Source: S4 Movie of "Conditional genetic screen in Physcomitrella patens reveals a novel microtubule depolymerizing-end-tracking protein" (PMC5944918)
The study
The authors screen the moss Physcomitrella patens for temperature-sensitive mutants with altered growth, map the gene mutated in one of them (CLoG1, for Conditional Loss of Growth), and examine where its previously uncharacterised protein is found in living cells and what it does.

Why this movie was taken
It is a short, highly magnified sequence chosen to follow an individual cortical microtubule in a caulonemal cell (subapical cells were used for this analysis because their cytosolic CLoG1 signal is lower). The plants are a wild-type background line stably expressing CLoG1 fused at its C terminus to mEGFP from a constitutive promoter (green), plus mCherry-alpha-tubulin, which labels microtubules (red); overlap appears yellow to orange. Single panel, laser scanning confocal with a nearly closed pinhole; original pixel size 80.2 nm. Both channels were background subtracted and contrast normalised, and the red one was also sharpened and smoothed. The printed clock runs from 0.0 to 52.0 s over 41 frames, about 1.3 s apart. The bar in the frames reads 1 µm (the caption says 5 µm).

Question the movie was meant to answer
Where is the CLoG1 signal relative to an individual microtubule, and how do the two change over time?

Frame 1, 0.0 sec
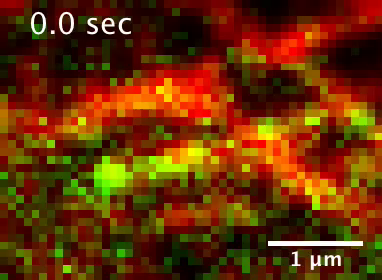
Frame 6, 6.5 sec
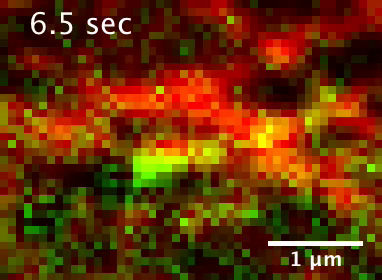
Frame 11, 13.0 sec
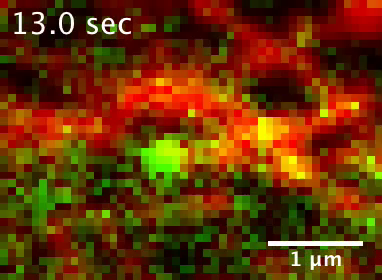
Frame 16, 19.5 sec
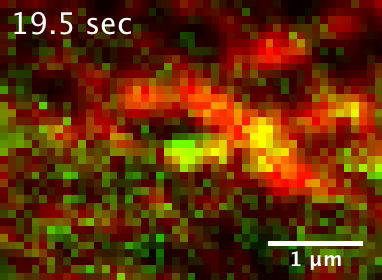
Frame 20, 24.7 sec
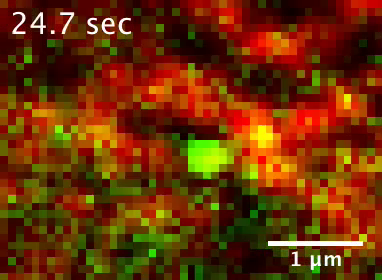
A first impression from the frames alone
CLoG1 stays concentrated on a receding microtubule end through fast, slow and halted phases. Seen: a compact CLoG1 spot recedes about 1.5 µm toward the crossing, and neither tubulin nor CLoG1 persists on the stretch it vacates. It remains on the end at roughly 4 µm/min, at about 1.2 µm/min and during a stop of about 4 s. Established: most well-known end-trackers, such as EB proteins, follow growing ends, so enrichment on a receding end is unusual. Inference: CLoG1 may recognise the structure of a shortening end rather than the speed of subunit loss. A cluster moving in step with the end is not strictly excluded.

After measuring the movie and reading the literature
A moss protein rides shrinking microtubule ends
A bright spot of the moss protein CLoG1 stays on a microtubule end as it shrinks, starting fast and then slowing, but the claimed stop did not hold up and the paper already reports this tracking from the same movie.

First, what failed: the 4 s stop is not confirmed, and CLoG1 amount cannot be compared between speeds because the spot is clipped. The spot's centre nearly halts in frames 6-9, but neither its outer edge nor the tubulin edge stops significantly (p=0.15-0.22 and about 0.8).

What is real: in one moss microtubule, a bright CLoG1 spot withdraws with the free end for 1.1 µm by frame 22 and 1.5 µm by frame 36, at about 2.1 µm/min in the first part. The tubulin edge retreats with it, about 0.1 µm away, and both signals fall from the stretch left behind. The start is faster, about 4 µm/min, in the green channel (p<0.001, window taken from the data); tubulin alone is too noisy to show it (p=0.15-0.19).

All five other movies opened show CLoG1 on a receding end at some time. The S6 left end carries it in all 23 sampled frames. S8 and S9 give the control the first reader asked for: in 2 of 2 growing ends the signal is low (medians 14 and -9), and on the same ends late in shrinkage it is high (90 and 102). None of 46 growing frames exceeds the late-shrink median, although 8 of 25 late-shrink frames fall below the highest growing frame.

Some measurements limit the claim. Early in shrinkage, S8 and S9 ends look like growing ends, and the S6 right end has no clear signal for frames 1-21. So CLoG1 is not on every shrinking end at all times.

The best explanation is that CLoG1 follows shortening ends over a range of speeds. The mechanism is untested: direct recognition of the end, a depolymerase partner and a multivalent cluster remain open. Multivalent NDC80 and yeast Kar9 bodies show that a cluster can do this.

The paper already says so. Its title names a depolymerizing-end tracker, Fig 7A is this movie with a kymograph that bends from faster to slower, and Fig 7C gives two speed populations from 46 ends. It states that CLoG1 was never seen accumulating on growing microtubules, and Fig 8B shows the two catastrophes. Figs 6 and 9 add no single-end data.

What is left is small: the speed change within one end, and a lag of about 8-13 s before CLoG1 appears in 2 of 2 catastrophes. Speed-dependent loading would explain that lag equally well. The score stays low.

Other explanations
1) Cluster held or pushed by the end: for, the spot is compact and lasts about 45 s; no test here separates it. Multivalent NDC80 tracks shortening ends in vitro; Kar9 bodies persist on shrinking and growing ends, whereas CLoG1 is low on 2 of 2 growing ends. About 25%. 2) Recruitment by a depolymerase: for, the authors suggest a kinesin-13 link because both ends are tracked; not tested. About 35%. 3) Motor-driven particle on a stable microtubule: against, the tubulin edge retreats too and in S6 signals on both ends move inward. Under 3%. 4) Drift, bending or focus loss: against, the crossing bundle stays put; the spot shifts about 2 px in y in frames 1-7, so bending may add to the fast start (about 25% as a contributor), under 3% for the whole run. 5) Halt as pixel-locking of a clipped spot: for, both edges give no significant stop. About 75% as the account of the halt. 6) Over-expression makes the end signal: raised by the authors, not testable here.

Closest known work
Nearest: PMC5944918 (the source, opened in passages): same movie, same conclusion. Left over: the speed change within one end (visible in its Fig 7A but not discussed in the passages read) and numbers for the lag in Fig 8B. Nearest by another group in plants: PMC5288973 (opened), Arabidopsis GPT1/2 track growing ends and leave when shrinkage starts, the opposite behaviour; it also cites XMAP215 as not distinguishing growing from shrinking ends. PMC5940359 (opened): multivalent NDC80 tracks shortening ends and stalls them under load, in vitro. PMC9859758 (opened): yeast Kar9 bodies stay on growing and shrinking ends. PMC10980340 (opened): plant SPIRAL2 tracks and stabilises minus ends. Abstracts only: PMC5090061 (MCAK end recognition) and PMC3923297 (Ska binds straight and curved microtubule structures).

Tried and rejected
The halt was tested by spot centre, green edge, tubulin edge and constant-rate nulls, and not confirmed. CLoG1 amount against speed was dropped because of clipping. The first centroid track locked to whole pixels and was replaced. Drift was rejected. The edge finder misjudges some S8 frames (43, 51-55) and the S6 right end at frames 23-27; those values stay in the medians and ranges where they fall in the windows. Growing-frame positives: S8 frames 13-17 and 29-31 read 22-29, and S9 frames 21-23 read 52-65 where the tip passes a standing green streak. The slanted S9 green trace at frames 35-57 lies inside the tubulin edge and was not counted as growing-end signal. Eight literature searches turned up no other plant protein said to mark both shrinking ends.

